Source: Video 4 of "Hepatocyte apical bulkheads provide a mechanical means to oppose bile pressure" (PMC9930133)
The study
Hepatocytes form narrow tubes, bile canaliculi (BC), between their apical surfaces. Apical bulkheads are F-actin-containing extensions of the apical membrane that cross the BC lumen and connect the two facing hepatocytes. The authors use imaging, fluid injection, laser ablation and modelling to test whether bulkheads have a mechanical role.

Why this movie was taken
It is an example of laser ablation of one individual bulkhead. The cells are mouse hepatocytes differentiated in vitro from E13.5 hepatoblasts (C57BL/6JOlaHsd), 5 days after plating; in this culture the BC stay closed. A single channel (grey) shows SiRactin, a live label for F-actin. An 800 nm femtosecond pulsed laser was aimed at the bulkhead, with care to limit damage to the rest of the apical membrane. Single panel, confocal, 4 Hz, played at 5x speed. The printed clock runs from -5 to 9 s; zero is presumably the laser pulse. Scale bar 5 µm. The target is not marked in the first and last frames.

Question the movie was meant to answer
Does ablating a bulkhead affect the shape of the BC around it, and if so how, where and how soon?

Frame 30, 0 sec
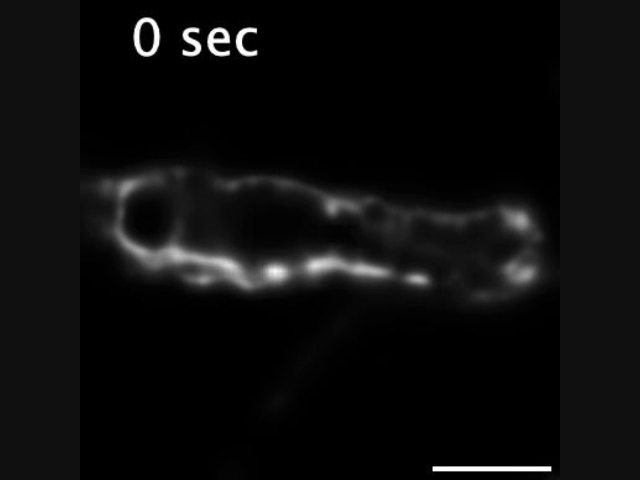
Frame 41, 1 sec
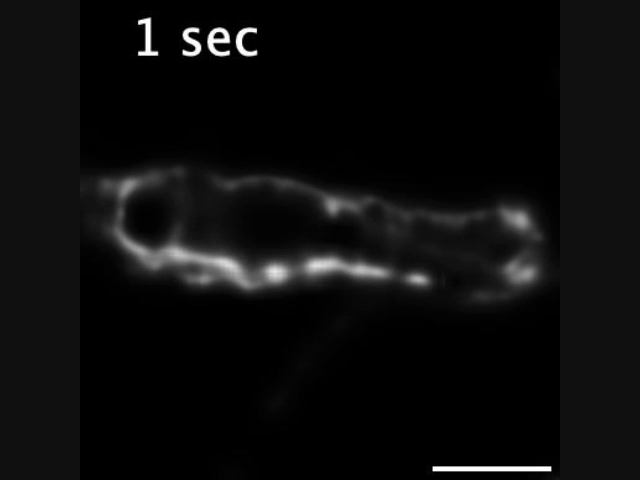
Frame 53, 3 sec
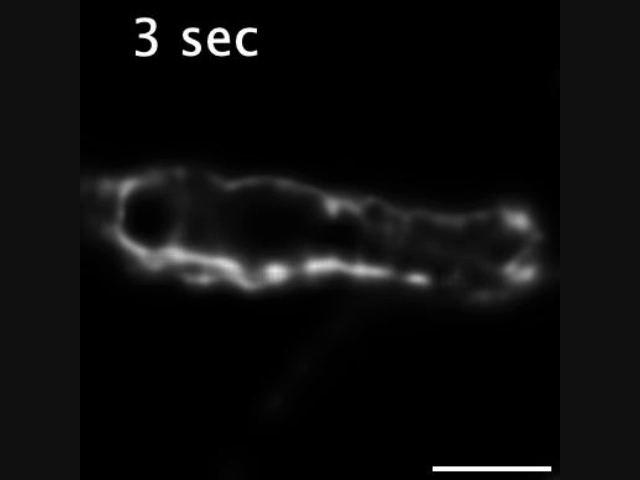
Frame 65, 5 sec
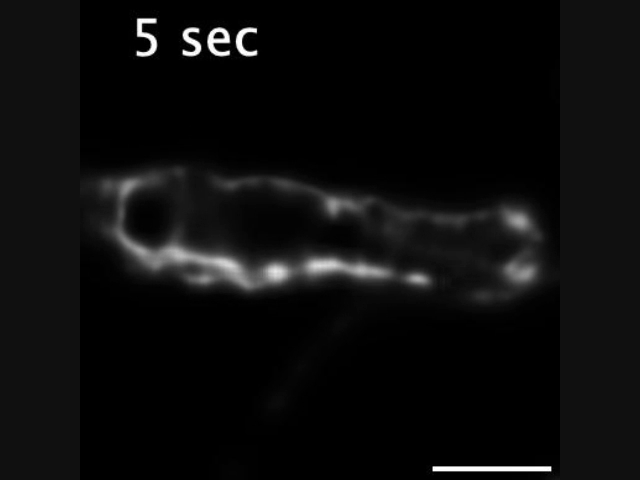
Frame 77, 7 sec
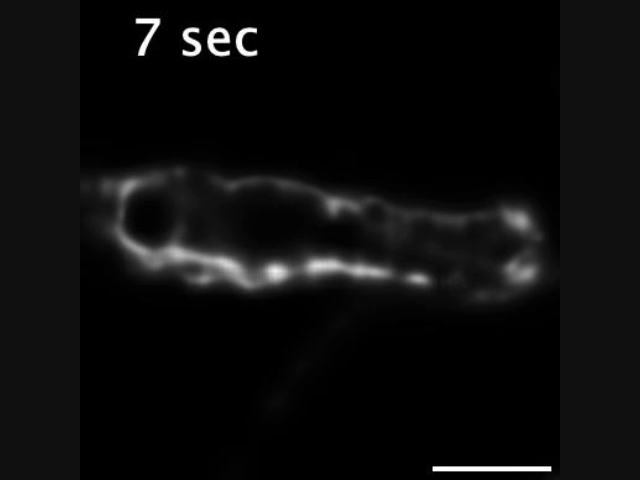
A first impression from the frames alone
Release is tiny, very local and arrests within about a second, leaving a residual waist and inward-arched anchor. Seen: the strand is intact in frame 28 and gone in frame 30. Both walls shift slightly outward at the anchors, then hold to the end. The neighbouring bulge keeps its outline and the F-actin-rich wall still arches inward at the old anchor. My notes put the total widening near 0.2 µm, fading within about 1 µm along the wall, which is close to the resolution limit. Inference: if this tie alone held the waist against pressure, its loss should let the lumen round out over a length comparable to its width. A response this short looks more like a small tent in the cortex relaxing. The larger waist could be held by a cortex remodelled into that shape, by out-of-plane bulkheads, or by the junctions. A bulkhead might therefore both pull elastically and, over time, template a wall shape that outlives it.

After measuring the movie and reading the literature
Cutting one tie only partly rounds a waist
When a laser cuts one actin-rich tie across a narrow bile channel, the channel widens there by about 0.2 micrometres almost at once and then keeps a smaller waist, most simply because the cut is thought to remove only part of the tie.

What is missing comes first. No z-stack shows whether part of this bulkhead survived the cut, so the cause of the residual waist cannot be settled from the movie.

A bulkhead is an actin-rich tie across the bile canaliculus. The reader saw the walls part slightly when one was cut, then stop with the waist still visible. The pixels agree. Outer width at the anchor rises from 3.07 to 3.29 µm, ratio 1.072. Both walls move, far beyond placebo steps, at every threshold. Two thirds to four fifths of the gain is in the first frame; by about 1 s it is essentially over. In Video 5, the only other bulkhead cut available, the trackable wall steps out by about 0.18 µm over a similar reach. That makes 2 of 2 cuts.

The reading needs three corrections. The response is not tiny for this experiment: 1.07 is the mean of 38 cuts in Fig. 4e. It is not so local: the moved patch is about 2 µm wide at half height, two thirds of the waist, and fades at 1.5-2 µm. A rough estimate of mine from the paper's own radius, thickness and pressure brackets this reach, so it does not call for a cortical tent. And the residual is real but poorly measured: the bottom arch is 19-49% relieved, the top between 23% and 60%, by method.

The plainest explanation is a partial cut. The laser was aimed at the innermost ridge to spare the base, and the amount removed is unknown. The Appendix simulates several depths and notes that stiff remaining material would hold the wall. The junction ring also stays, and 9 s is shorter than the actin turnover the authors cite.

Does the tie also mould the wall? Evidence is mixed. Against: indentations were rarely seen after deflation, and earlier work saw lumina bulge where stripes were lost. For: in Video 5 the arch stays level or grows as the canaliculus deflates, though a stump could do this. My Video 3 test depended on threshold. The template idea is possible and untested.

The nearest known work is the source paper. It reports the local step, its speed and its dependence on cut depth, and Fig. 4c shows the plateau and the remaining waist. Only the lateral profile and an approximate residual are additional, and both are ordinary for a partly cut elastic tie. Denoised single-section data limit every number here.

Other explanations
1. Cortex remodelled into a waisted resting shape that outlives the tie (about 12%). For: the arched F-actin-rich wall persists to 9 s; in Video 5 the arch survives deflation. Against: the Appendix reports indentations were rarely seen after deflation and sets a straight resting width. Video 3 is mixed: indentation at bulkheads falls on deflation at thresholds 25-35, while at 12-18 one top notch grows (333 to 376, 235 to 373 nm) and the other bulkhead shows none before.
2. Waist held mainly by neighbouring bulkheads or the junction ring (about 15%; may add to the leading explanation). For: a second faint structure lies about 1 µm to the right. Against: it also dimmed, 18 to 10, so it may have been hit or may be part of the same bulkhead; one plane cannot separate these.
3. Artefact of bleaching, lost strand light, focus or drift (below 3%). For: peak positions are biased by lost strand light. Against: both walls move outward on their outer flanks at every threshold, placebo steps are small, and Video 5 repeats it.
4. Arrest because a sealed lumen conserves volume. Far narrowing is only 7-9 nm in the first two frames and builds over seconds: not supported.

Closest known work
Nearest: PMC9930133 (opened), the source: same movie, same immediate local step and plateau, and a model in which partial cuts release partly. Left over: only the lateral profile (about 2 µm at half height) and an approximate residual arch, in 2 cuts.
PMC8329733 (opened by keyword): over hours a bulge coincides with loss of the stripes and the tube recovers as new ones form; no laser cut in the passages read.
PMC10481669 (opened by keyword): bulkhead loss goes with dilated lumina in cholestasis; no cut in the passages read.
PMC11607689 (opened by keyword): loss of bulkheads gives isotropic expansion; no cut in the passages read.
PMC8061695 (not opened, abstract opening only): reviews irreversible cell-shape change.

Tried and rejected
Lost strand light biasing the edge: the outer flank at four thresholds still gives the step. Volume conservation as the brake: far narrowing is not simultaneous. Deflation in Video 3 as a test of a templated waist: threshold-dependent. My own claim of a firm 20-30% relief, and of a clear difference in relief between the two movies: both weakened, because main is 19-49% (bottom) and up to 60% (top) and Video 5 is 44-73%. Exponential time fit: dominated by slow drift (tau 5.8 ± 3.0 s), not used. Video 5's top wall, the main movie's bottom wall at x 434-460 and its top wall at thresholds 50-65 over the arch chords: too faint to use.

